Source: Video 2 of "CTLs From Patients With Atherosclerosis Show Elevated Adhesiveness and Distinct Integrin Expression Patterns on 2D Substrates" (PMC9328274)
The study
The authors sort CD8+ cytotoxic T-lymphocytes (CTLs) from the blood of patients with atherosclerosis and healthy donors, seed them on six surfaces (plastic or fibronectin, each alone, with patient plasma, or with medium conditioned by atherosclerotic plaque), and measure adhesion, movement, and integrin and chemokine receptor mRNA.

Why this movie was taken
It is a representative random walk recording of CTLs from patient 1 on plastic with no coating, filmed after 24 h of incubation and a medium change. Single panel, phase contrast, 20x objective, 36.5-37°C, serum-free AIM-V medium, no fluorescent marker. Coloured numbered lines are tracks of individual cells made with the MTrackJ plugin in ImageJ; the colours only tell tracks apart. Frames are 30 s apart; 270 frames, about 2 h 15 min. The white scale bar has no stated length. No chemokine gradient was applied.

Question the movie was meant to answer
How do individual CTLs attach to and move over this surface, how far and how fast do they go, and what shape are their paths?

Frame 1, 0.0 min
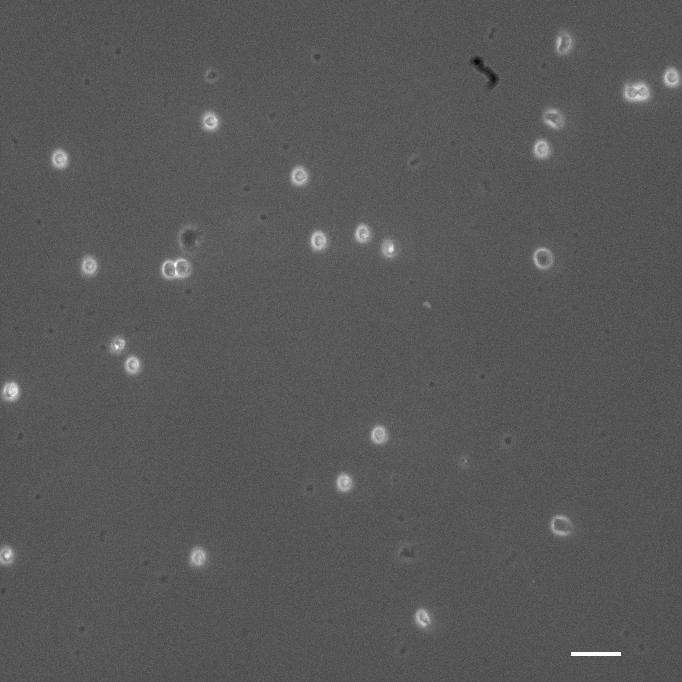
These are CD8+ cytotoxic T-lymphocytes from a patient with atherosclerosis, resting on bare plastic. In tissue, a CTL patrols for target cells by amoeboid crawling: actin polymerisation pushes out a leading edge, myosin II contracts the rear into a uropod, and integrins such as LFA-1 and the β1 family give brief grip that must be released as quickly as it forms. Chemokine receptors can bias or boost this cycle. Here there is no gradient and no deliberately added ligand, so any walking must come from the cells' own polarity and whatever grip they find, perhaps on albumin from the medium or proteins they deposited during the 24 h incubation. The recording tests whether that is enough for adhesion and travel, and whether paths persist or keep turning.

At the start, most of the roughly two dozen cells are compact, round and phase-bright, as expected of unpolarised lymphocytes with little spreading. A few are elongated or irregular, so they may already be polarising. Two have wider, thinner rims and darker interiors, which could mean flattening, swelling or declining health. Some sit in touching pairs, by contact or possibly recent division. A single frame cannot separate attached cells from merely settled ones; movement will.

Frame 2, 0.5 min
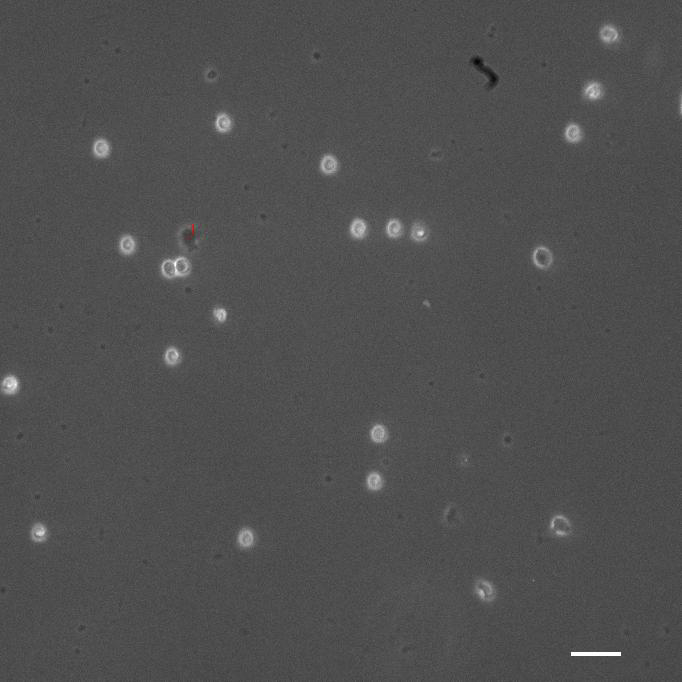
Most of these CTLs are being carried by fluid rather than crawling, which shows that they are not firmly attached to the plastic. In one 30 s interval, over a dozen cells shift the same way, toward the right and mostly slightly upward, many by about two cell diameters. If they are typical lymphocytes of 7-10 µm, that is roughly 30-40 µm/min, faster than T cells usually crawl. They stay compact, without a consistent leading edge or uropod. Residual flow from the medium change is a likely cause.

The flow separates bound cells from settled ones. The touching pair, both thin-rimmed cells, the dim, dark-centred body above the pair and one round cell near the centre hold position. Something resists drag there, perhaps integrin contacts or nonspecific sticking; damaged cells can stick too. The first track starts on the dim body.

I suggested the irregular cells might be polarising; those near the upper right now look rounder as they drift, so tumbling is at least as likely.

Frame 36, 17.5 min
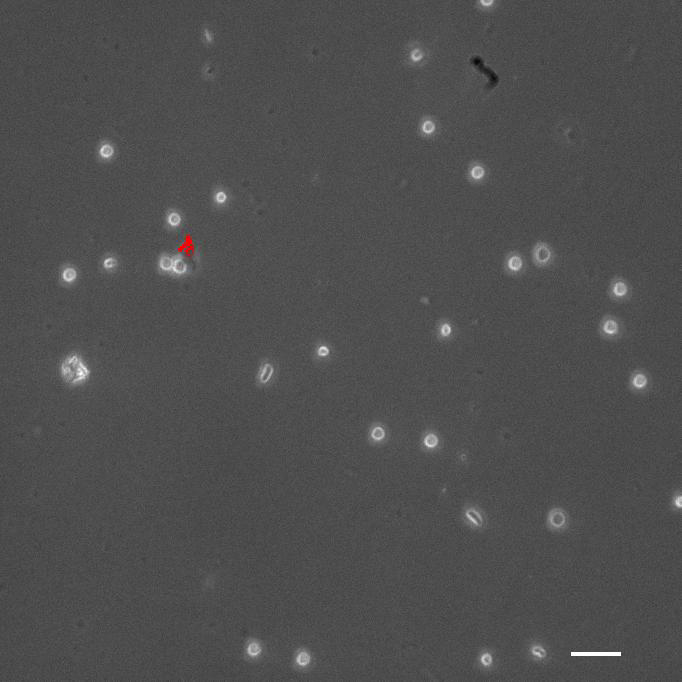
The dim body above the touching pair is a live, flattened cell that crawls. Its low phase contrast fits a thin, spread CTL, so I was wrong to list it among the possibly damaged cells stuck in place. It first stays almost still, then by 9-12 min stretches toward the pair, rounds back by 14.5 min, and by 17.5 min has slipped along the pair's flank. Its track folds over itself within roughly one round-cell diameter: it probes, retracts and turns without keeping a direction. Probably actin-driven protrusions form, but weak or short-lived grip, or unstable polarity, keeps them from becoming sustained travel.

The pair, both thin-rimmed cells and the central round cell remain nearly in place, while the loose population turns over almost completely. Flow persists: a large clump, new since 12 min, drifts the same way, but more slowly than the early cells. Some drifting bodies look like narrow discs on edge, so tumbling red cells may be mixed in.

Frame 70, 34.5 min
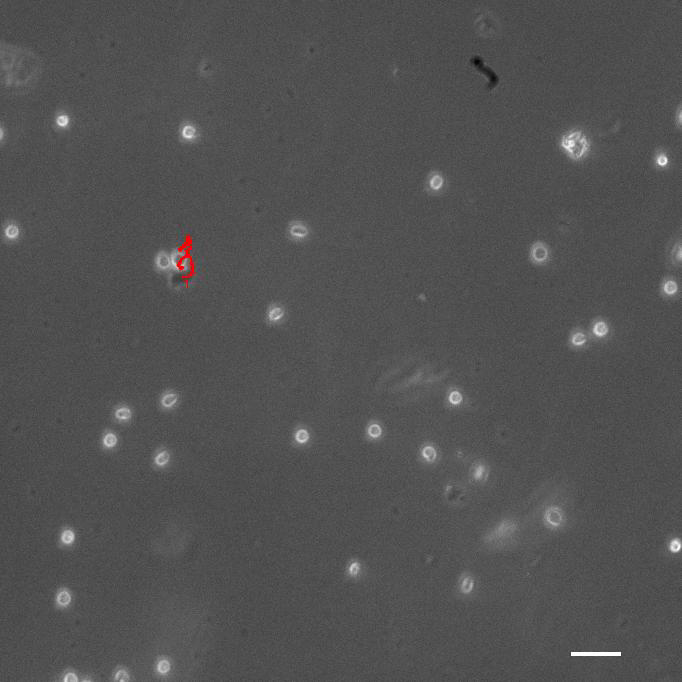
The tracked CTL is still crawling, but it creeps around the touching pair instead of leaving across open plastic. It first moves inward against the nearer cell by about 23 min, backs out along its flank, and by 34.5 min lies on the pair's far side, roughly three round-cell diameters from its starting point. That last stretch runs against the upward part of the flow, so the cell is generating its own traction. Probably contact helps: LFA-1 binding ICAM-1 on a neighbour could give grip that the plastic lacks, although a shared sticky patch would look similar. Nothing suggests killing, since both neighbours stay intact.

Capture from the flow also occurs. One round cell comes to rest on open plastic near the upstream side at about 26-27 min, and another on the downstream side at about 32.5 min; both then hold while others drift past. Neither spreads, and the thin-rimmed cells and the central round cell also hold without polarising, so adhesion alone does not start crawling. Loose cells keep moving at about four diameters per minute, as at the start, which makes ongoing convection likelier than my earlier explanation, residual flow from the medium change.

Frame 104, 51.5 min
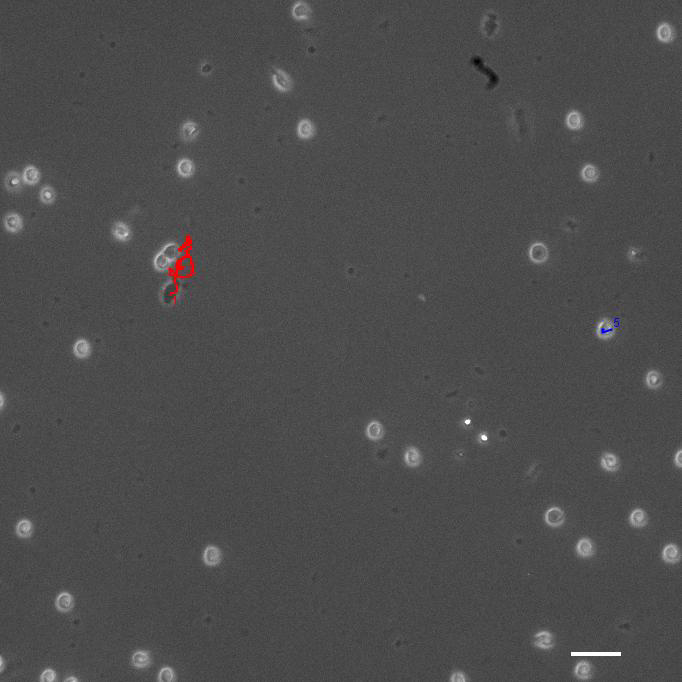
The tracked CTL is beginning to leave the touching pair, after staying beneath it for most of this interval. Its track closes a loop and doubles back against the pair until about 48 min. Then the cell elongates away and by 51.5 min lies just beyond the pair, still thin and low in contrast. It again moves against the upward part of the flow, so it has its own traction on or near bare plastic, which weakens my idea that it needs a neighbour for grip. Probably one protrusion finally outlasted its competitors. The nearer partner has swung up around the other cell, perhaps pushed or through its own movement.

Cell 5 receives its track only at 49 min, but it appears to be the round cell caught at about 32.5 min, which has stayed within about one diameter since, with no clear front or uropod: nearly 20 min of adhesion with little travel. Another round cell comes to rest near the upstream edge at about 51 min. A granular, probably damaged body crossed the field at roughly one cell diameter per minute, but loose cells still drift at four to five, so flow has not weakened. The thinner rims across the field probably reflect focus, not spreading.

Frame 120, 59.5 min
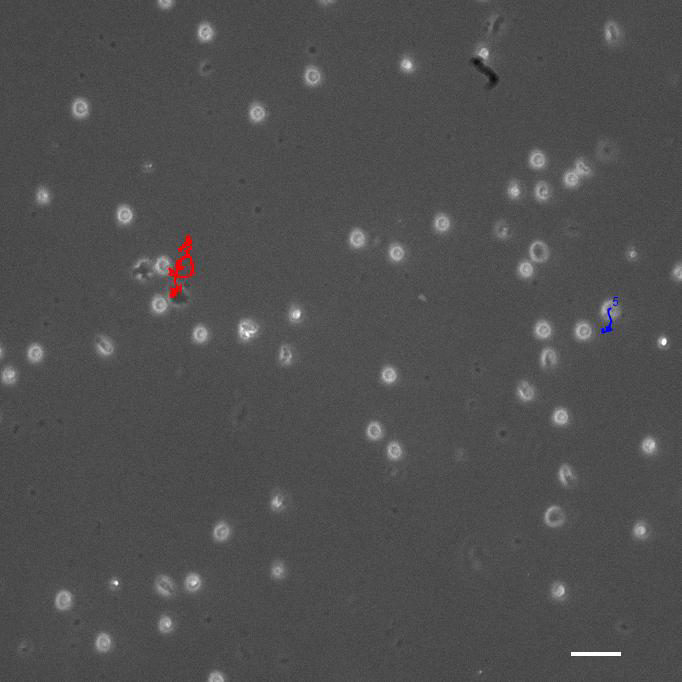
A second anchored CTL has spread. The outer member of the touching pair, apparently the one that had swung up, looks mottled from about 52.5 min but keeps a compact outline until about 57 min. It loses its bright rim by 58 min, and by 59.5 min is a thin, dark cell with a lobed margin, separating from its still-round partner. This resembles the tracked crawler's low-contrast state, so it probably reflects actin-driven protrusions gripping the plastic, although the ragged edge could also mean blebbing or early damage.

The crawler itself has stalled just beyond the pair, its track knotting within less than a cell diameter. The departure I described did not become persistent travel.

Cell 5 holds nearly still until about 55.5 min, some 23 min after it was caught, then elongates and shifts roughly one diameter by 59.5 min. Loose cells sweep past far faster, so it remains attached and is probably crawling, though its path has the upward component of the flow. The central round cell and thin-rimmed cells still hold. Anchored cells thus seem to start moving individually, after variable delays.

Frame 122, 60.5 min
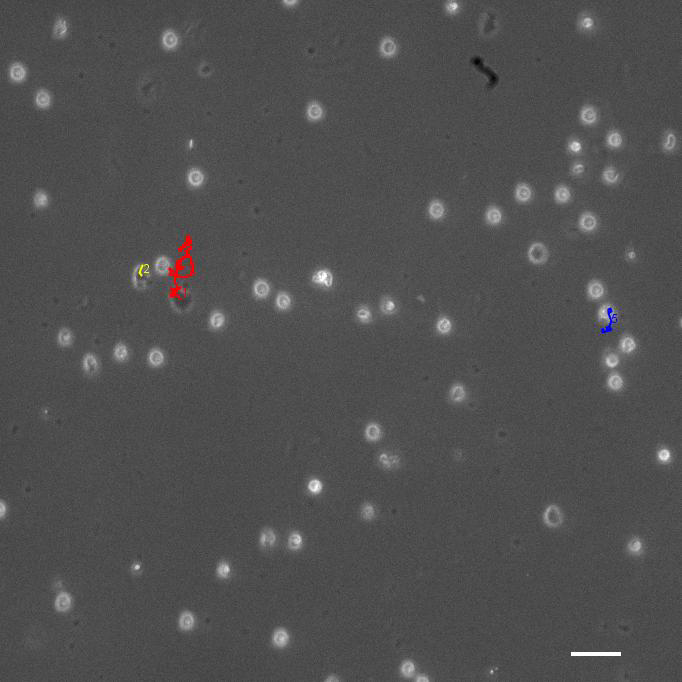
The second spread CTL, now tracked as cell 2, is reshaping while it stays attached. The broad, lobed body of 59.5 min draws in and by 60.5 min is a narrower, elongated cell with a bright edge on the side away from its partner. Its centre moves less than half a round-cell diameter, against the flow's upward component. Local thickening or partial retraction after spreading probably explains this, which makes the damage I considered less likely without ruling it out.

Cell 5 slips back slightly along its own path, also against the flow, which strengthens the case that its movement is its own but shows that its direction is not maintained. The crawler and the central and thin-rimmed cells barely shift.

Loose cells travel nearly five diameters per minute, in the same direction as before and slightly faster than the four or so of the opening minutes. The fluid is therefore still convecting an hour in, and attached cells must resist at least as much drag as at the start. One round cell beside the crawler is gone from its side within 30 s, so proximity did not hold it there.

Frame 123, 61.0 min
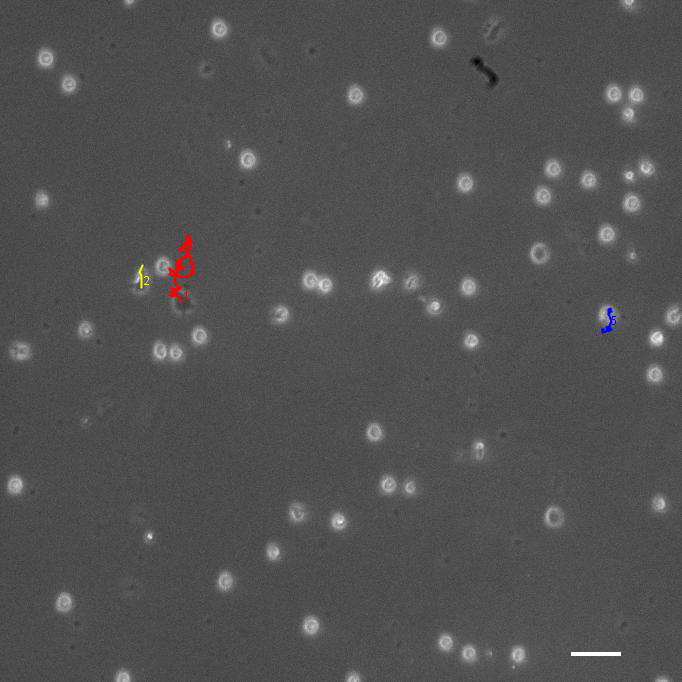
Cell 2 keeps crawling and takes a second step in much the same direction. Its tracked point advances a little over half a round-cell diameter, against the flow's upward component, while its partner stays rounded and in place, so the gap between them widens slightly. The bright edge seen at 60.5 min is replaced by a dimmer, patchy body, so I probably read too much into that edge; the cell seems to be thinning and reshaping quickly, as expected if actin protrusions extend and collapse. Part of the step may therefore be shape change rather than travel, and two steps do not establish persistence.

Cell 5 stays put while the round cell next to it and the three just below are swept on, as are most loose cells, at roughly 3-6 diameters per minute. This separates its grip clearly from the drifting population. The first crawler hardly advances, and the central and thin-rimmed cells hold, so attachment still mostly produces waiting, with movement in brief steps.

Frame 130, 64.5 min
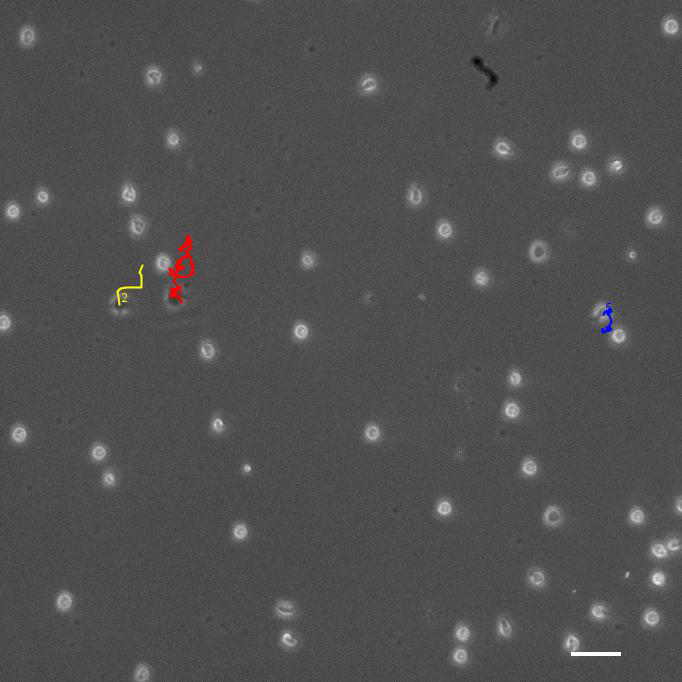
Cell 2 now crawls in earnest, covering about two round-cell diameters in 3.5 min. It turns sharply sideways away from its partner by 62-63 min, then turns again by 64.5 min, leaving a stepped track. The sideways run opposes the flow's main component and the last leg opposes its upward one, so drift cannot explain this path; the cell must be pulling on the plastic. It remains thin, dark and patchy while travelling, which makes the early damage I kept open at 59.5 min unlikely. Probably a new protrusion took over as front at each turn. In other work, T cells use LFA-1 on ICAM-1 to crawl upstream, but one cell on bare plastic cannot show that bias.

The first crawler only shuffles within about half a diameter. Cell 5 stays within its own track, varying in shape and brightness, while a drifting cell comes alongside. The central and thin-rimmed cells hold, so sustained travel still belongs to very few attached CTLs.

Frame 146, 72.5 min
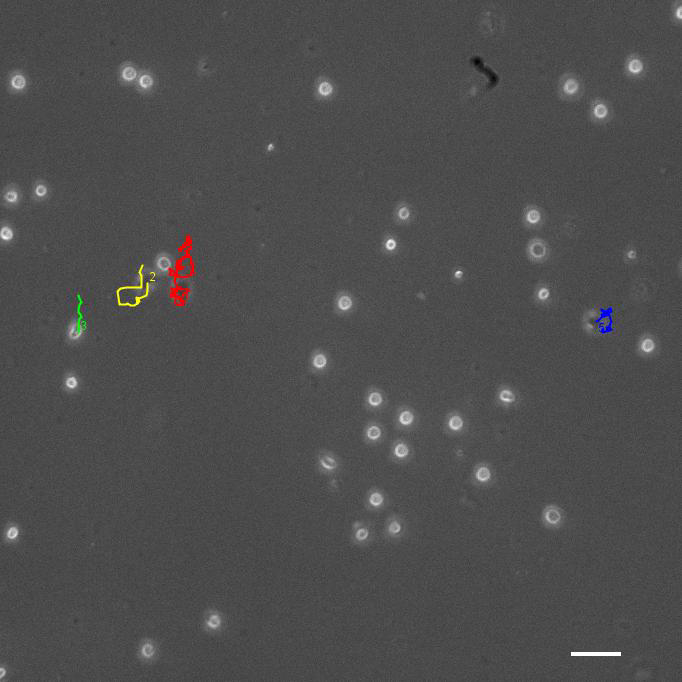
Cell 3 appears to have been captured from the flow and to have begun crawling soon afterwards. Its site is empty at 66 min; a round CTL sits there at 67 min, then elongates and advances steadily for almost two round-cell diameters by 72.5 min, against the flow's upward component. Cell 5 waited more than 20 min between capture and crawling, so the delay varies widely, probably because cell 3 was already activated or landed on a stickier patch.

Cell 2 keeps crawling but loops back toward its rounded former partner, ending about one diameter from where its track began despite a path several times longer. The return runs with the flow, though far slower than loose cells, so the loop argues against a consistent upstream bias. A new protrusion probably takes over as front at each turn.

Grip can also be lost without any crawling. The round cell caught near the upstream side at about 27 min never spread, and it is gone soon after 68.5 min. The first crawler still shuffles locally. Cell 5, thin and patchy, reaches slightly beyond its track against the flow. The central round cell, both thin-rimmed cells and cell 2's partner hold without crawling.

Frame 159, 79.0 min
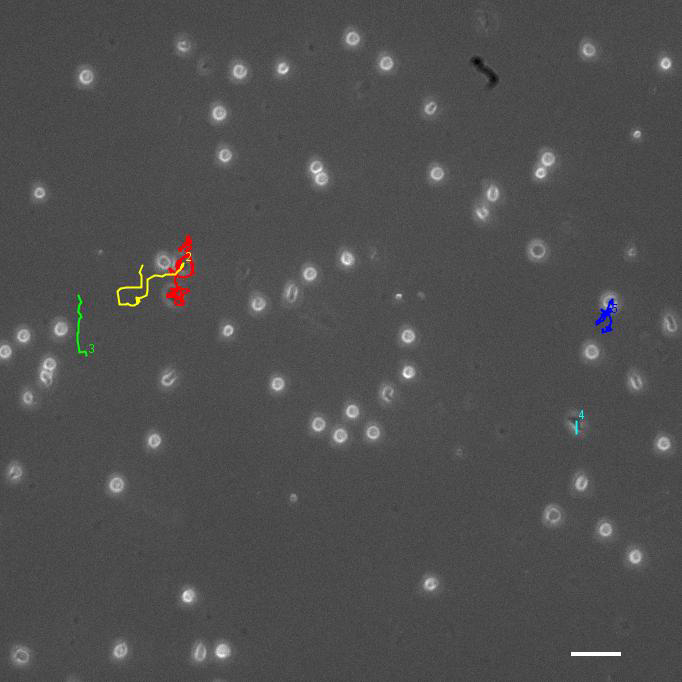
Attachment proves reversible for a crawling cell as well. Cell 3 crawls about one more diameter against the flow's upward component, then rounds up at 75-75.5 min as its track turns briefly with the flow, and is gone by 76 min. It probably let go of the plastic as it rounded and was swept off.

Cell 2 passes its rounded partner and stops on the far side by about 76 min, having covered roughly two diameters. This leg follows the flow, but far more slowly than loose cells, so active crawling still fits. It then barely advances; the first crawler also stays local. Cell 5 shifts about one diameter and looks rounder and brighter by 78.5-79 min, probably from retraction.

Cell 4, newly tracked, is caught and spreads quickly: its site is empty at 76.5 min, holds a compact body from 77 to 78 min, and by 79 min has a thin, low-contrast cell. Another round cell arrests toward the upstream side at about 74 min and stays round. The central round cell, both thin-rimmed cells and cell 2's partner hold.

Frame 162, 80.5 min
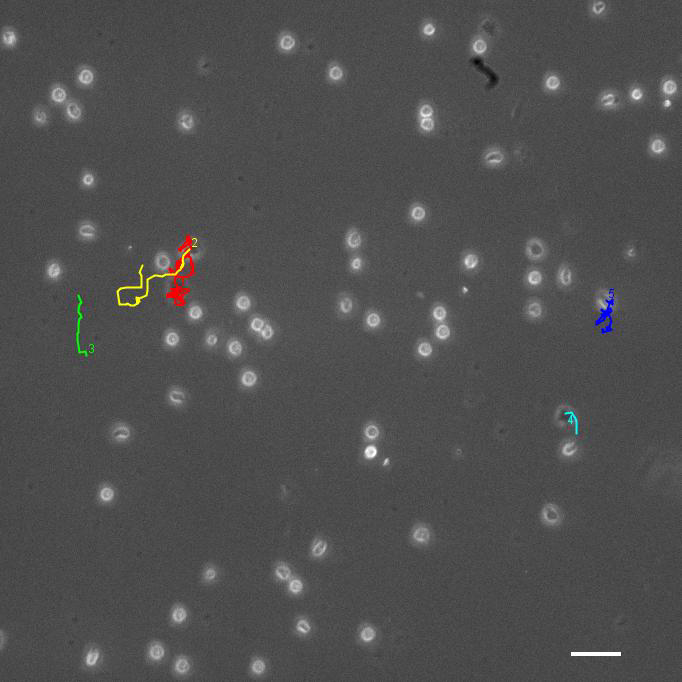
Cell 4 is now crawling as well as gripping, so its capture and rapid spreading have led quickly to movement. It continues briefly upward, then turns sideways against the flow's main component, advancing a little over half a round-cell diameter in 1.5 min. Its dark, broad body with a partial bright rim fits a spread CTL that is pulling on the plastic. The turn probably reflects a new actin-driven front replacing the last.

Cell 2 ends its pause and creeps almost one diameter beyond its partner. This leg follows the flow, but loose cells travel roughly eight times faster, so it remains attached. Cell 5 stays bright and round until about 79.5 min, then is patchier by 80.5 min. A passing cell would have moved on within 30 s, so quick retraction and respreading is the likelier reading.

A small round cell that had held near the upstream edge since about 51 min, without spreading, is lost between 80 and 80.5 min. A loose touching pair drifts about six diameters while staying together, so these cells may adhere to each other more firmly than to plastic. Both thin-rimmed cells and the partner hold; the first crawler stays local.

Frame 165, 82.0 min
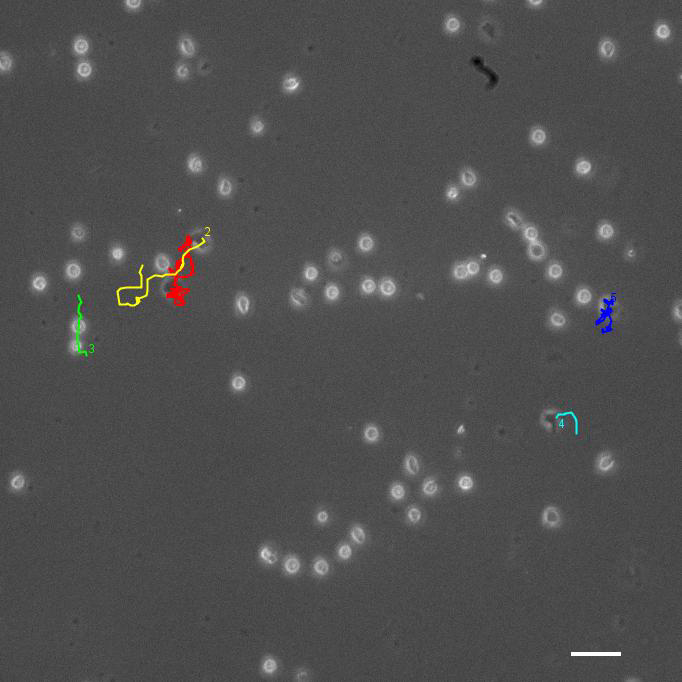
Two CTLs keep crawling in opposite directions at once, so their headings come from each cell's own polarity, not a shared cue or the flow. Cell 4 extends its sideways run against the flow by about half a round-cell diameter, its thin body lying ahead of the tracked point with a bright crescent along the leading side. That edge is probably the thicker actin-rich front, though phase contrast cannot show this. Cell 2 advances nearly one diameter away from its partner, with the flow. Their similar modest pace suggests that grip and protrusion turnover, rather than drag, set the speed.

Loose cells cover roughly six to eleven diameters in the same 1.5 min, perhaps because they float at different heights. Two round cells now lie on cell 3's old track, but they probably drifted in and do not show its return. Flow also brings loose cells up against a thin-rimmed cell, which stays put. The first crawler and cell 5 remain local, and cell 2's partner holds.

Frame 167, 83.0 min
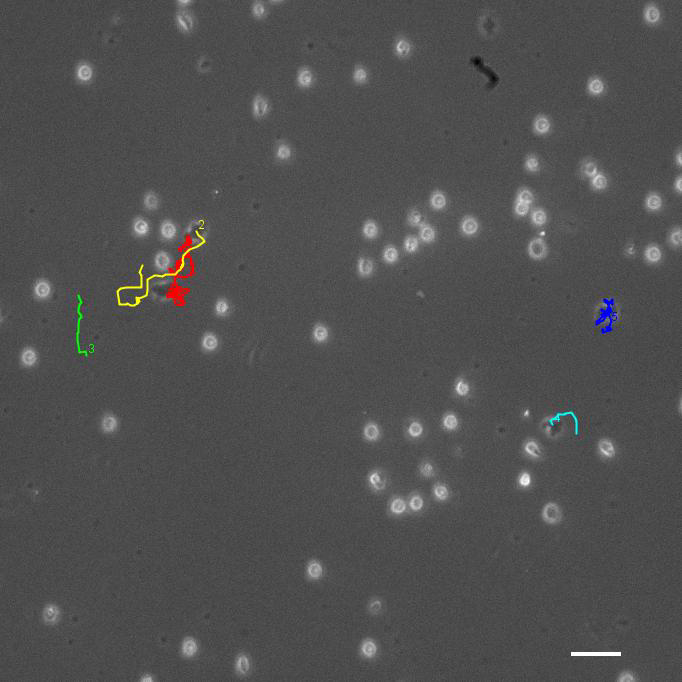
Both active CTLs turn within this minute, so each cell's polarity is short-lived, and the opposed runs of the last note do not continue. Cell 2 stops heading away from its partner and veers about half a round-cell diameter sideways, against the flow's main component. Cell 4 goes slightly further along its run, then hooks downward by 83 min. Its leading crescent has gone and its dark, patchy body now lies below the bend, so the old front probably collapsed and another took over. Both stay thin and attached.

Cell 5 slips back about half a diameter inside its own track, against the upward component. The first crawler stretches a thin body out beside its knot, protrusion without much net travel.

Both cells on cell 3's old track are gone from it within 30 s, confirming that neither was its return. Loose cells also leave the thin-rimmed cell they touched, so contact did not capture them. Both thin-rimmed cells, cell 2's partner and one round cell below centre hold; the last shows again that grip need not bring spreading.

